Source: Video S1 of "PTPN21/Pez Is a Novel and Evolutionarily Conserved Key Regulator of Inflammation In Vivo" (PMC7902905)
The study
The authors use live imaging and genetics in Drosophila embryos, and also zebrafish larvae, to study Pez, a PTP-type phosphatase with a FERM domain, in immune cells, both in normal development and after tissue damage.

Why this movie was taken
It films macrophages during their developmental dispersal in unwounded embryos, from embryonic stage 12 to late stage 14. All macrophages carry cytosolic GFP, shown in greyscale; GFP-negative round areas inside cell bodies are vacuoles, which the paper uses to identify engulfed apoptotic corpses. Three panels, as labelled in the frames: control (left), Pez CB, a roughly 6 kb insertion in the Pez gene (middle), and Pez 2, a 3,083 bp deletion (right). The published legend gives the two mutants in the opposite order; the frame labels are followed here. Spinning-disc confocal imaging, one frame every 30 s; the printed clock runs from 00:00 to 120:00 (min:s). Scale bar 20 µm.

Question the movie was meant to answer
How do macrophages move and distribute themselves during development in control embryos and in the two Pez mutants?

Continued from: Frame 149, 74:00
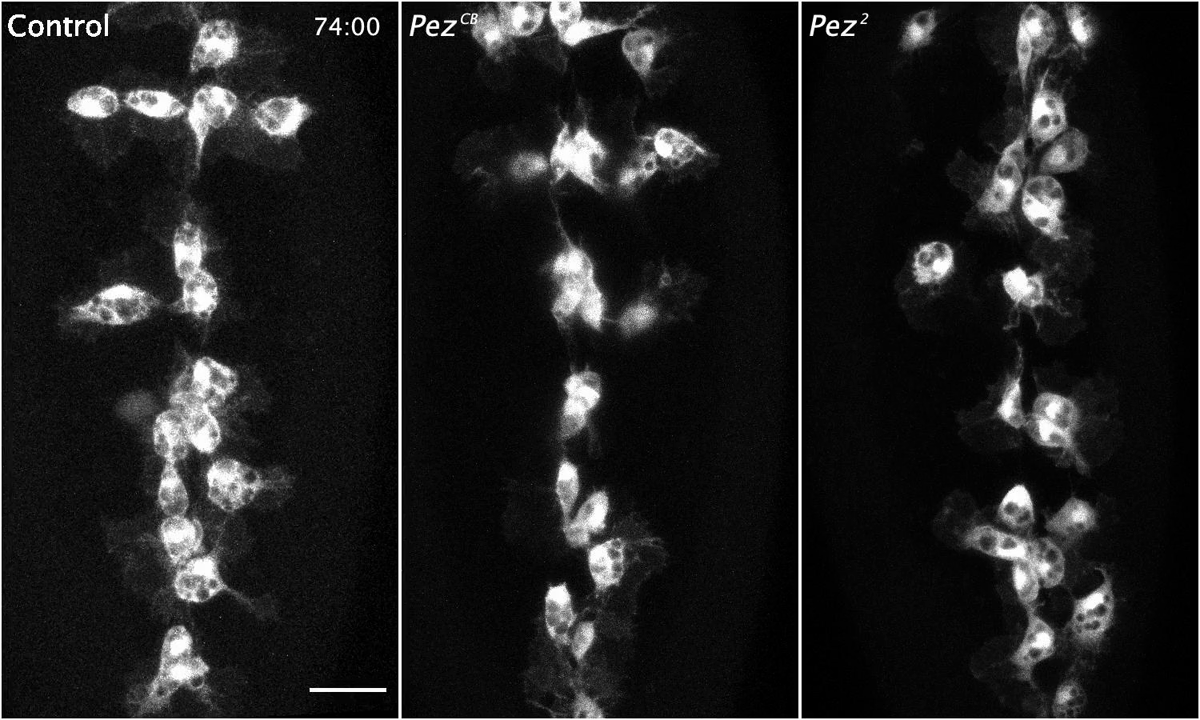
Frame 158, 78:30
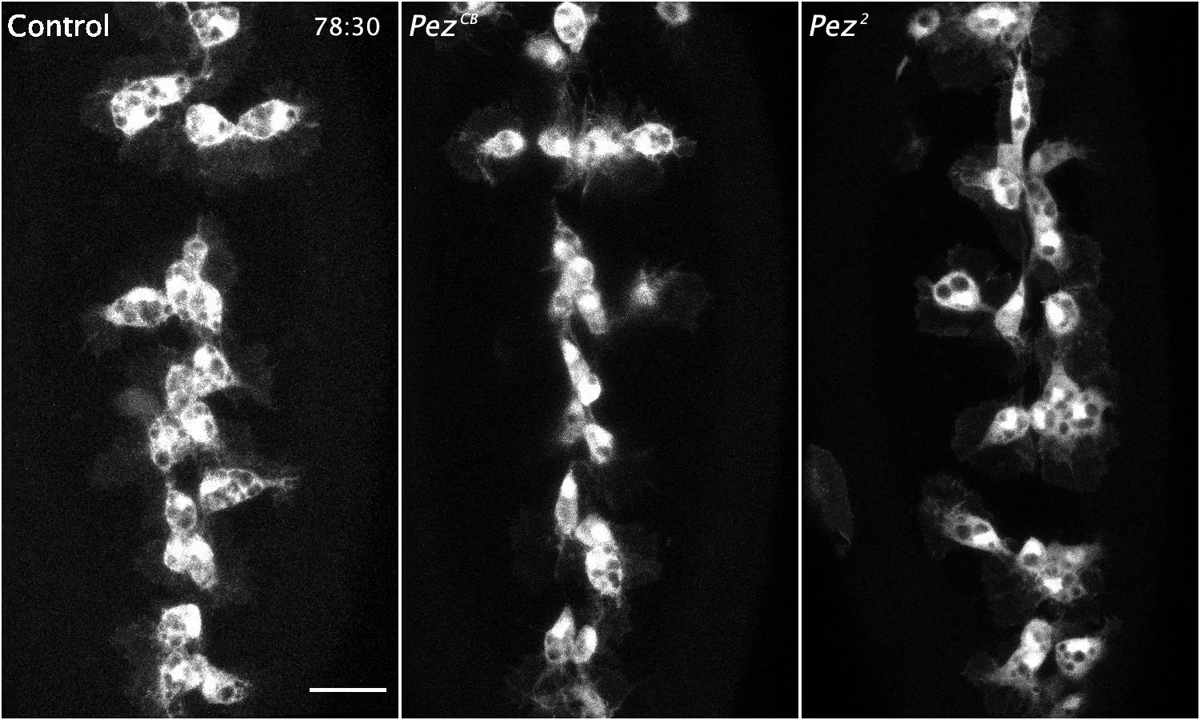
Macrophages are lining up across the body at segmental levels, but the side routes still carry traffic both ways. In Pez CB, the blurred cell beside the midline sharpens and shifts about 7 µm outward, so four cells form a row much like the control's earlier one. The deeper-looking exits noted before were therefore probably real, and Pez CB can make this arrangement.

The control row meanwhile splits into two pairs. Its outermost cell moves about 10 µm inward to its neighbour, and the second-level flank cell falls back against the midline cluster, so neither had committed to the flank. Another vacuolated control cell polarises outward, and one leaves the column for the front group.

In Pez 2, two midline neighbours separate into parallel files as one stays linked by a thin process to the flank cell. A front-group cell stretches outward behind a fan-shaped lamellipodium, while a vacuolated leader advances about 12 µm. A faint sheet entering from the flank is probably another macrophage's lamellipodium, its body out of view.

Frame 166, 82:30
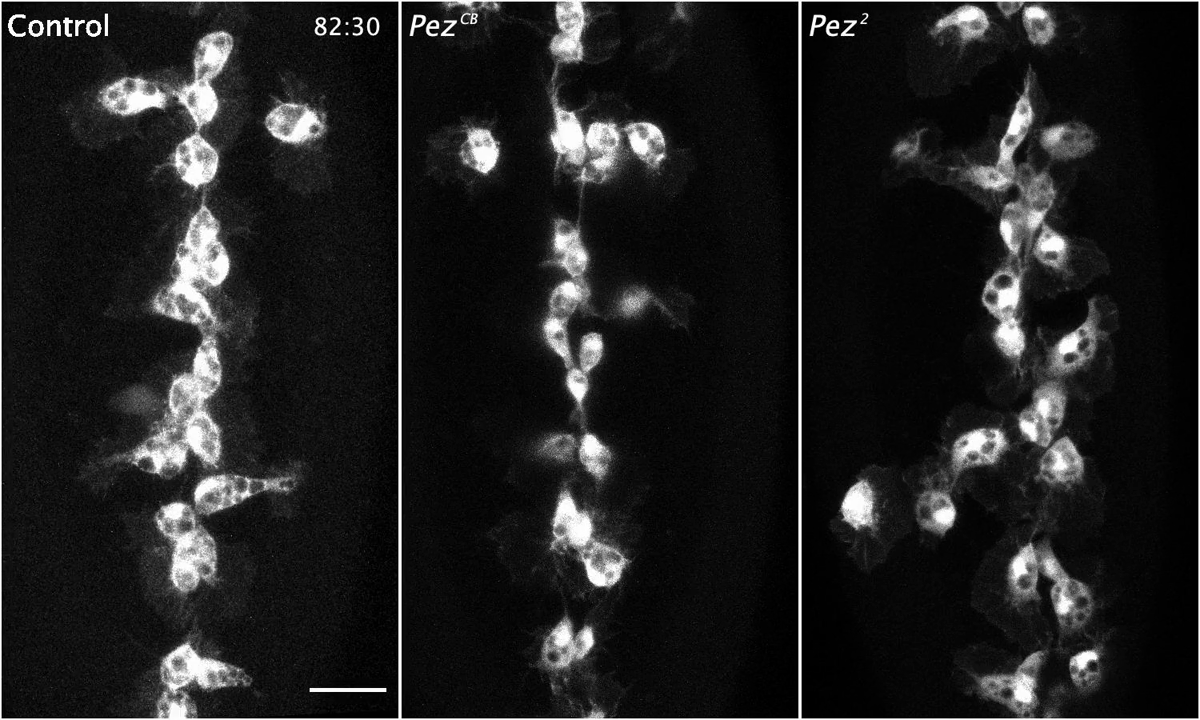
Control macrophages are dividing between midline and flank by pulling apart neighbour by neighbour. In the headmost right-hand pair, the cells stay joined until about 80:30, then a thin link retracts and they part: the outer cell ends about 7 µm farther out, the inner about 10 µm along the midline toward the cluster ahead. The opposite pair also splits, one cell returning to the midline. This is the best case yet for contact repulsion, although midline attraction of the inner cells would look similar. The second-level flank cell is now back in the column.

In Pez 2, the sheet from the flank was indeed a lamellipodium: its macrophage crawls in from about 80:00, while a front-group cell shifts about 10 µm outward to face it. Meanwhile the two-vacuole flank cell, out for about 25 minutes, returns to the midline, and the dense midline cluster disperses. Pez CB's outer row cell moves about 6 µm outward and rounds up. Both mutants can therefore still separate and redistribute.

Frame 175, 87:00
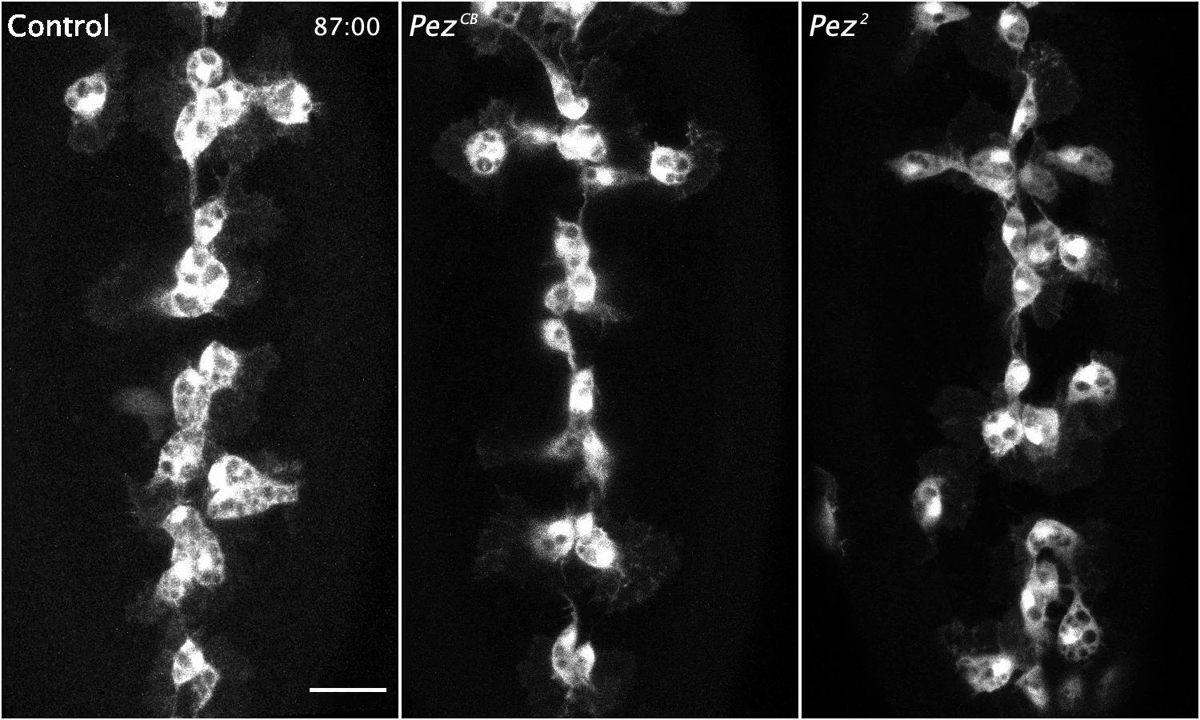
Macrophages are now loosening the column by breaking contacts, and Pez 2 gives the clearest candidate yet for contact repulsion. Its incoming flank cell meets the lamellipodium of the vacuolated neighbour at 82:30–83:00, then turns, narrows and withdraws about 8 µm outward, fading by 87:00; its neighbour stays put. Following the curved flank out of focus could add to the fading, but the reversal fits repulsion despite the Pez deletion.

Farther along the Pez 2 midline, one cell advances about 19 µm. A vacuolated neighbour rejoins the column and trails a process towards that group until about 85:30, then retracts it, leaving a wide gap.

In control, the left flank cell moves about 12 µm outward, while a midline cell reaches across to its right-hand counterpart. The inner cell of the pair that parted turns back about 7 µm headward after 85:30, so that repulsion, if real, did not last. Farther from the head, a column cell joins the outward-pointing cell, so the two now share one route. Pez CB's right row cell moves about 8 µm outward behind a broad lamellipodium; its blurred second-level cell is lost from view, either returning or leaving focus.

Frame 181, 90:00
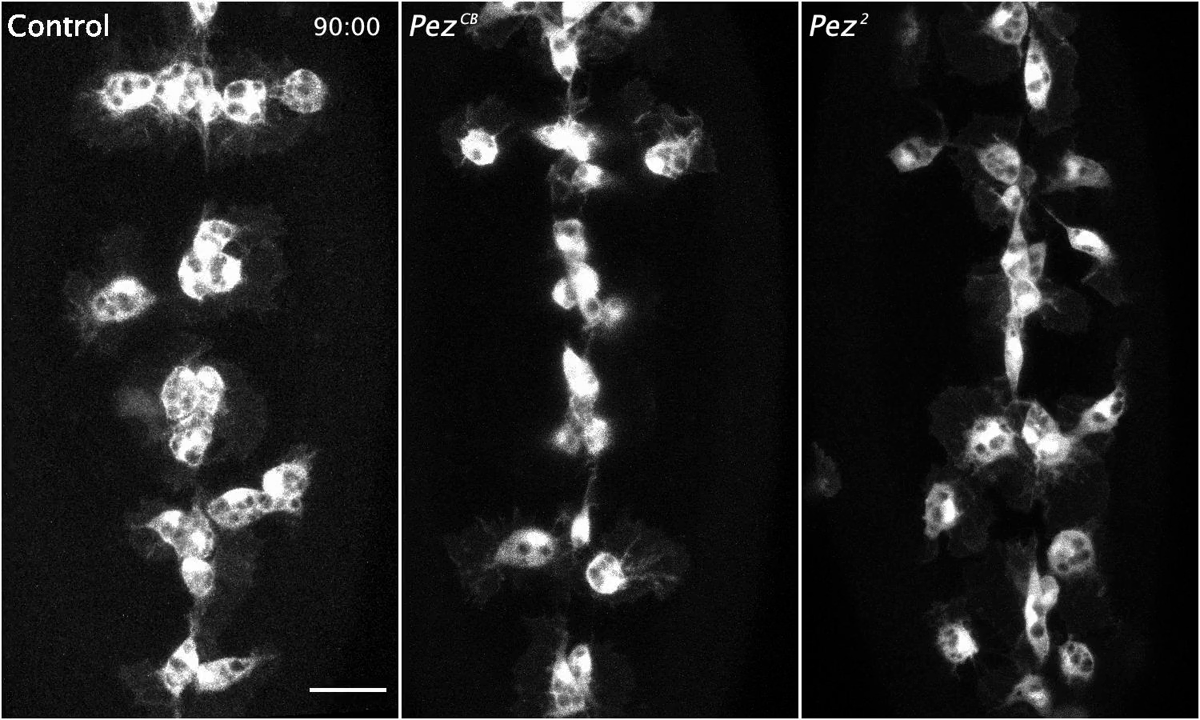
Macrophages are now leaving the midline in opposite directions from the same body level, turning clusters into rows. In Pez CB, the front group opens within about 2 minutes: two cells shift roughly 7–9 µm apart, each behind an outward-facing lamellipodium, while a third stays on the midline, linked headward by a thin process. Its earlier row cells hold both flanks.

In control, a cell leaves the next cluster behind a broad lamellipodium, loses contact by about 89:30 and ends roughly 18 µm out. Thin links between this cluster and the headmost group also break, leaving a clear gap. Yet the headmost left flank cell returns about 9 µm inward, and the inner cell that had turned back rejoins the same row after about 12 µm more headward, so contact can be regained from two directions. The pair farther along stretches into single file, its leader outward.

Pez 2's group farthest from the head spreads, with one cell moving about 12 µm out on one side and a vacuolated cell about 6 µm on the other. Contact repulsion could drive these separations, but paired lateral cues would look similar; both mutants still spread sideways.

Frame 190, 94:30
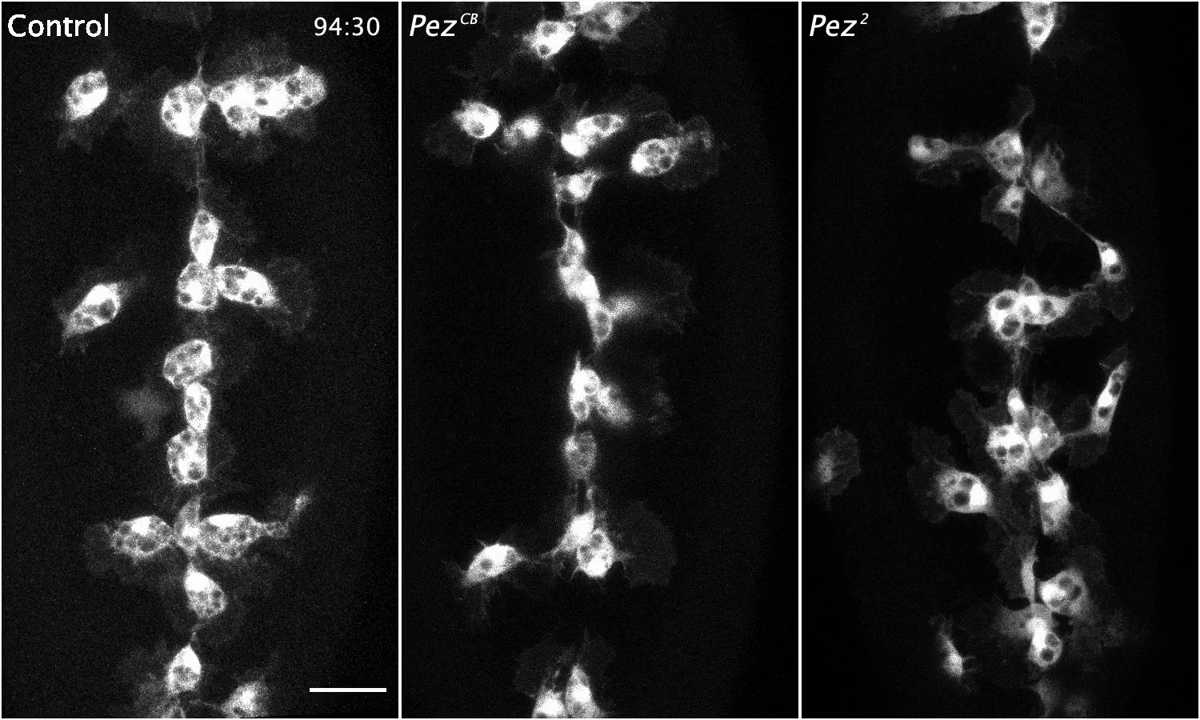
Macrophages keep swapping flank for midline cell by cell, and control cells now show the clearest lasting exits from the column. The leftmost control cell of the headmost row breaks away again, moving about 9 µm outward, so its return was brief. At the next body level a cluster cell moves out behind a broad lamellipodium, giving outward-polarised cells on both sides, while a thin process reconnects this cluster headward across the gap I noted. The cluster beyond stretches into single file.

Farther along, the paired control cells part within a minute: the inner returns to the midline, while the outer shrinks to a thin remnant by about 94:00, probably travelling deeper along its lateral channel. A column cell then shifts about 7 µm to the opposite side.

In Pez CB's front group, one cell moves about 11 µm farther out but its partner falls back to the midline, despite an outward lamellipodium. In Pez 2, midline cells gather into a compact group, and a flank cell keeps a long, thin link to the column. Exits remain reversible in both mutants, as they have been in control.

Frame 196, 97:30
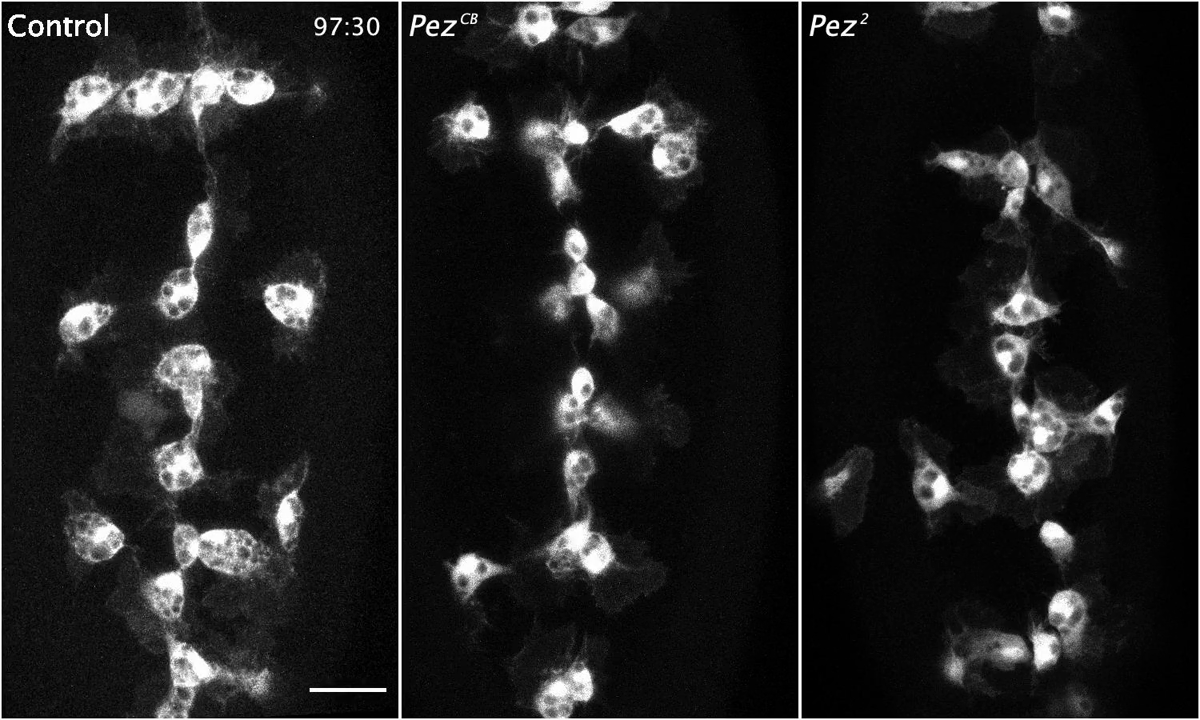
Control macrophages are separating at the body levels where side routes open. At the second cluster, the right-hand cell pulls free behind an outward lamellipodium by 96:00, retracts a thin trailing process by about 97:00 and ends roughly 12 µm out. Its former neighbour shifts about 5 µm the other way, which fits contact repulsion but could also reflect opposing cues. In the headmost row, the outer right cell shrinks to a thin process, probably entering a deeper lateral channel, while a midline cell reaches across to rejoin the left flank cell.

Farther along, a control cell moves about 10 µm out on the left, and the remnant on the right grows back into an elongated cell from 95:30. That cell stayed on the flank throughout and probably only changed depth or shape.

Both mutants also spread. A second Pez CB cell moves about 12 µm onto the right flank, and blurred cells now flank its next cluster on both sides. In Pez 2, a vacuolated cell moves about 8 µm outward, while a compact group loosens into file.

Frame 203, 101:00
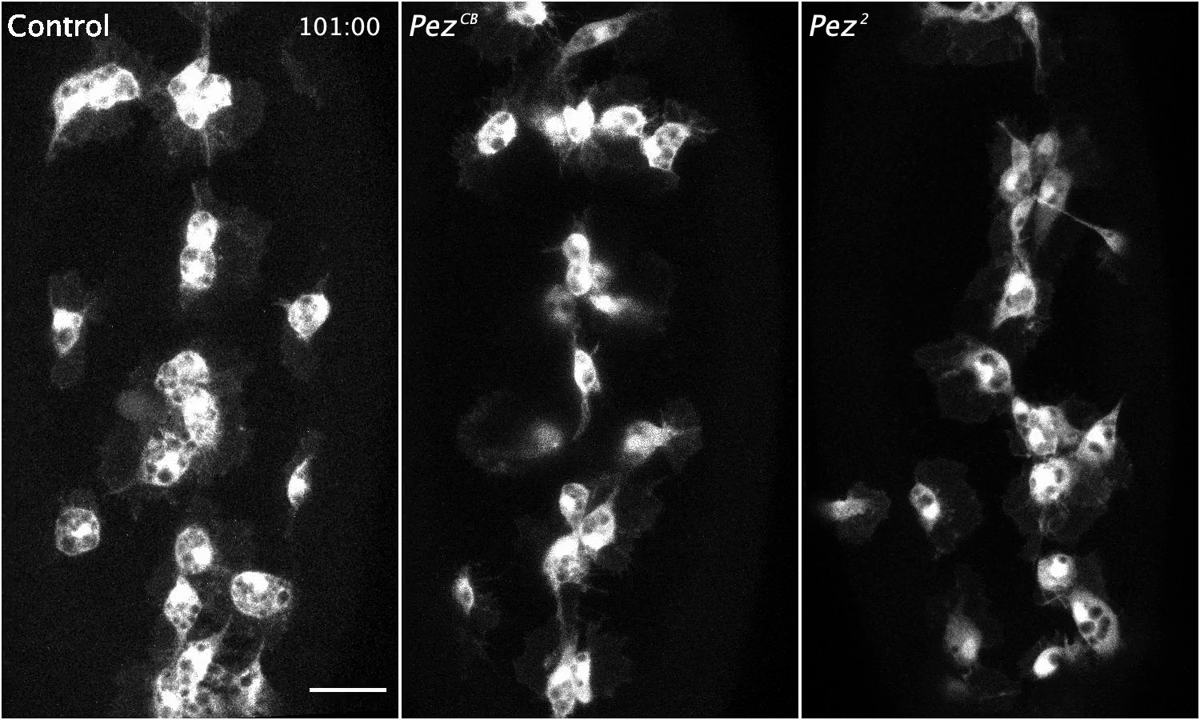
Control macrophages now break contacts from both ends of a row, and one pair gives another candidate for contact repulsion. Farther from the head, a vacuolated cell leaves its midline neighbour by 98:00 and moves about 13 µm out and away from the head. It meets the trailing end of the elongated flank cell around 98:00–99:00; that cell then retracts its tail and ends about 9 µm headward, shrinking as if leaving focus. It could equally have been following its channel. The headmost row splits too: an inner cell shifts about 10 µm to the left flank cell, while its right-hand member falls back to the midline. Both second-level flank cells edge about 5 µm outward.

Pez CB repeats paired exits: at a level farther along, blurred cells move apart behind outward lamellipodia, while a flank cell loses its midline link by about 99:00. In Pez 2, a headward flank cell returns about 15 µm to the midline, while another polarises outward, so traffic remains two-way in this mutant.

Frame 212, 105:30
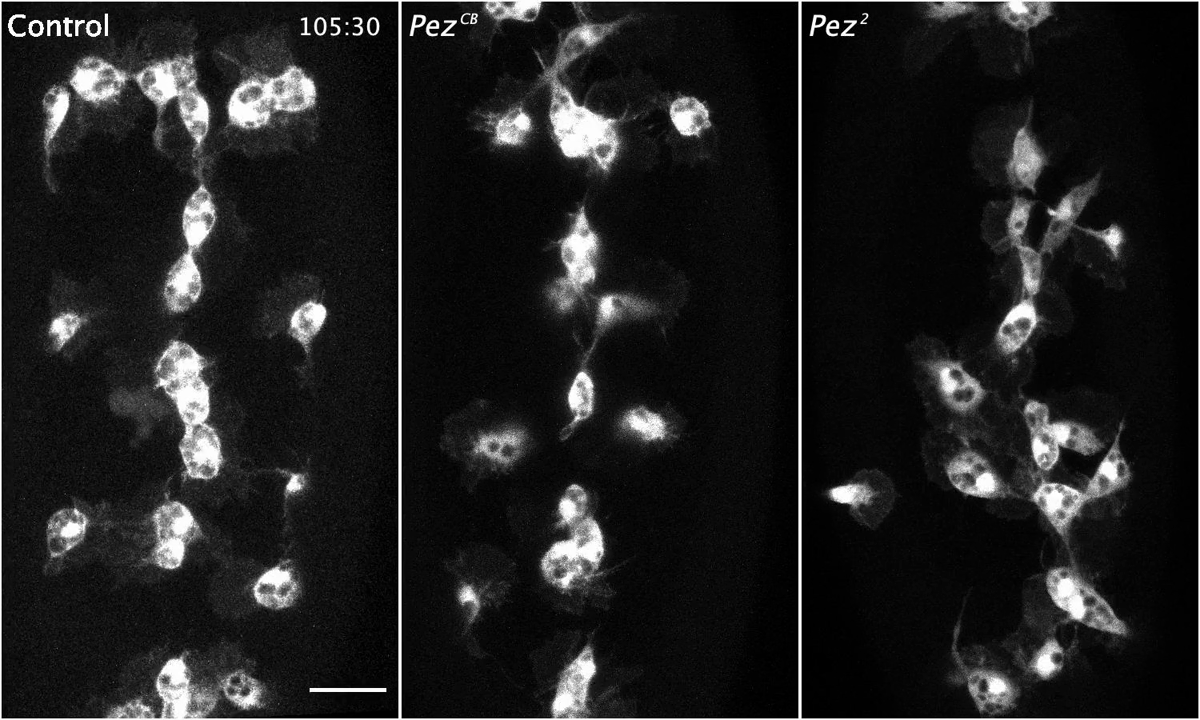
Macrophages are spacing out along the midline while flank cells still come back into contact, so repulsion alone cannot explain their layout. In the control's headmost row, the outer right cell I suggested had entered a deeper channel reappears by about 103:00 and moves inward. A midline cell travels about 10 µm outward to meet it, and they stay paired by 105:00. On the left, the pair instead separates. The control midline pair doubles its centre spacing to roughly 18 µm, keeping a thin link, and the next cluster straightens into single file. Farther along, a midline cell moves about 12 µm headward to rejoin its neighbour, while the elongated flank cell forms thin links to the midline and another flank cell.

In Pez CB, one row cell returns to the midline as the outer cell moves about 10 µm outward, drawing out a thin link that breaks by 105:30. In Pez 2, the headward group loosens; one flank cell moves about 15 µm inward and another about 8 µm outward. Both mutants therefore still remodel contacts and spacing.

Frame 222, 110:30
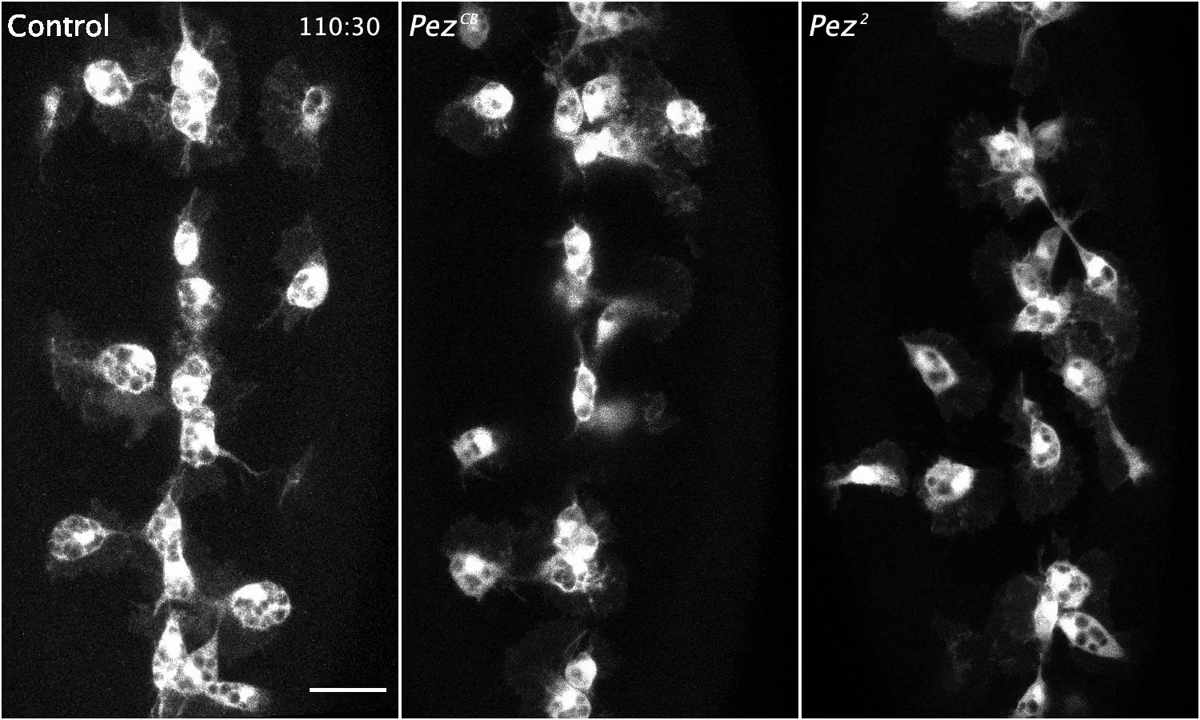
Macrophages are again redividing between midline and flank, with contacts breaking but also reforming. In control, the reunited headmost right pair parts within about 2 minutes: the inner cell moves roughly 11 µm to the midline cluster, while the outer shrinks to a thin remnant by 109:00, then broadens. Contact repulsion, midline attraction or movement in depth could each contribute. A heavily vacuolated control cell leaves the next cluster and ends about 14 µm out, evidence that corpse load does not prevent lateral migration. The spaced midline pair closes up by 108:00–109:00, then separates again, so spacing is dynamic.

In Pez CB, the headmost right flank cell stays out, but at a level farther along the right member of the pair that had left together moves about 8 µm inward, blurs beside the midline and fades, probably leaving focus; its left partner holds its place. The headmost cluster loosens.

In Pez 2, one midline cell advances about 20 µm to join the next group, opening a gap. Another moves about 16 µm headward, while a vacuolated flank cell loses its midline link by 110:30. Both mutants still exchange neighbours and redistribute.

